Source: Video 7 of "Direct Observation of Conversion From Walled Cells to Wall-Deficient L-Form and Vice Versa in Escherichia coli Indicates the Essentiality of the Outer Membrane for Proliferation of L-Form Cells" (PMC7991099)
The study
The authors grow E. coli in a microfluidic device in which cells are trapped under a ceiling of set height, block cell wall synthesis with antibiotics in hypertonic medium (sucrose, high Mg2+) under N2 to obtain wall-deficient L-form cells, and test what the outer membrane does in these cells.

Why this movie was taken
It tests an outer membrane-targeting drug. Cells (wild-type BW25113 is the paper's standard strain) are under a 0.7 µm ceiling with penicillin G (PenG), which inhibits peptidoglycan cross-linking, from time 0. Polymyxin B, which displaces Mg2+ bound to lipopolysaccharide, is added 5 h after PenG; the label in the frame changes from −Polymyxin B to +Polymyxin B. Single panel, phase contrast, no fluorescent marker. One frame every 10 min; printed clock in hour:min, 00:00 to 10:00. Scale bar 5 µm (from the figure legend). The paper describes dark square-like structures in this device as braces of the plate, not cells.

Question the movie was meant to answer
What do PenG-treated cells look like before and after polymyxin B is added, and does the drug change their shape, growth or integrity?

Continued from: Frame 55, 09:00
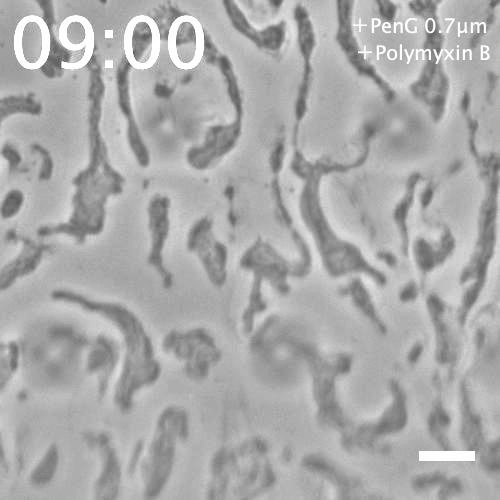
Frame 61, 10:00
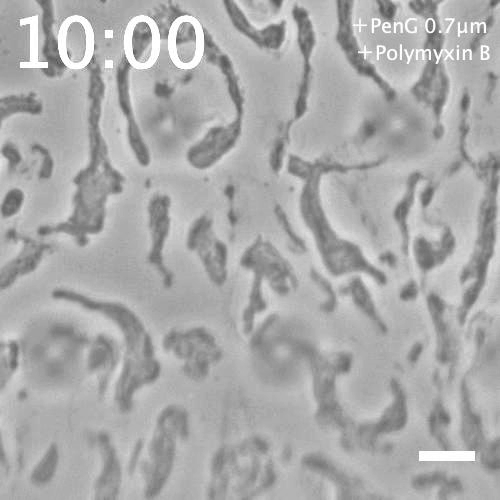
The population remains growth-arrested to the end, almost five hours after polymyxin B was added: no cell visibly enlarges, and the smooth teardrop stays the same size. What changes now is the decay of the thinnest remains. The slender bowed arm of the central beaded cell breaks stepwise: gaps open below its upper knob and along its length around 09:10–09:30, and by 09:50 it has parted from the body, leaving a short rod, a curved hook and the knob. The branched cell also loses its link to the strand above, leaving a blunt end, and its side arm comes free of a knob stuck at the brace by 09:50 and straightens by 10:00. These fragments do not round up, unlike the earlier daughters, so this is probably passive breakage of weakened envelope under gentle flow or stored tension, rather than division.

The arch's lumpy end relaxes into a smoother oblong without clearly growing, so some remains are still deformable. The simplest reading is irreversible loss of envelope integrity. In this study's separate PenG-only movie at the same ceiling height, some bodies collapse or lyse but most stay smooth and keep reshaping beyond 10 h, so spontaneous failure is unlikely to explain a field-wide arrest.

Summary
*E. coli* under PenG loses its rod shape because growth continues while new wall cannot be properly cross-linked. At 00:00 the cells are rods, many in division. By 01:00 they lengthen with almost no new septa, and by 01:30 most bulge locally, probably where the wall opened. Growth then goes into soft bodies, while the old arms stay narrow, probably still sheathed by peptidoglycan. Pale pockets, probably expanded periplasm under a lifted outer membrane, appear by 02:00. From about 02:40 cells divide without visible septa, either by being pulled apart or by pockets that cut the cytoplasm in two. A few cells lyse (01:20, 02:00, 04:30) or collapse, but most keep dense cytoplasm and grow, including half an hour after polymyxin B (05:40). Collapse then spreads from the lower field at 05:50: pockets vanish and almost the whole population shrinks and roughens by 06:20, and the last cells at the top follow by 06:40. To 10:00 I see no growth or division, only slow decay of the remains.

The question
Before the drug, PenG-treated cells are enlarged, irregular, mostly smooth and dense bodies with arms and periplasmic pockets, and they grow and divide (02:20, 03:20). After it, they change little until about 05:40, then collapse into shrunken, rough, non-growing remains (05:50–06:40, still so at 10:00). The movie clearly shows that shape, growth and integrity change after addition, but not by itself that the drug is the cause, since scattered failures came earlier. Separate movies of the same study support the cause. With PenG alone at the same ceiling, most cells stay smooth and keep reshaping beyond 10 h. With polymyxin B nonapeptide, a derivative that damages the outer membrane but has no direct killing activity in walled enterobacteria (PMC6359160), cells added to at the same time become smaller and some are lost, yet they keep moving and reshaping with no such sweep. Killing therefore probably needs inner membrane damage as well. Phase contrast cannot show which membrane leaks, or prove death.

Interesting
First, pale pockets cut cytoplasm in two while a faint outer contour still links the halves (02:50–04:10). The inner membrane may divide separately from the outer. I am moderately confident; separate fluorescent labels for inner membrane, periplasm and outer membrane, with photobleaching across the link, would test it.

Second, some cells lose their pockets while their bodies stay smooth or swell, then collapse ten minutes later (upper left, 06:10 then 06:20; top, 06:30 then 06:40), and failure moves up the field at roughly 1 µm per minute. Outer membrane failure may let cytoplasm swell before the inner membrane leaks; polymyxin B acts in that order on walled cells (PMC12578643). The order is fairly likely. A drug front is less so, because a free peptide should cross the field much faster unless delivery is slow or LPS captures it. Propidium iodide with a periplasmic reporter, a tracer dye added with the drug, and reversed flow would test both.

Third, several dark, shrunken bodies swell before the drug (03:00, 03:40, 04:30), though two collapse again (04:20, 04:50). In the nonapeptide movie one long cell turns thin, dark and ragged at 06:20 and is smooth again at 06:30. Collapse may thus be reversible water loss rather than death, which makes the lack of recovery after polymyxin B more telling. I am moderately sure; membrane-potential dyes and osmotic shifts on single cells would help.

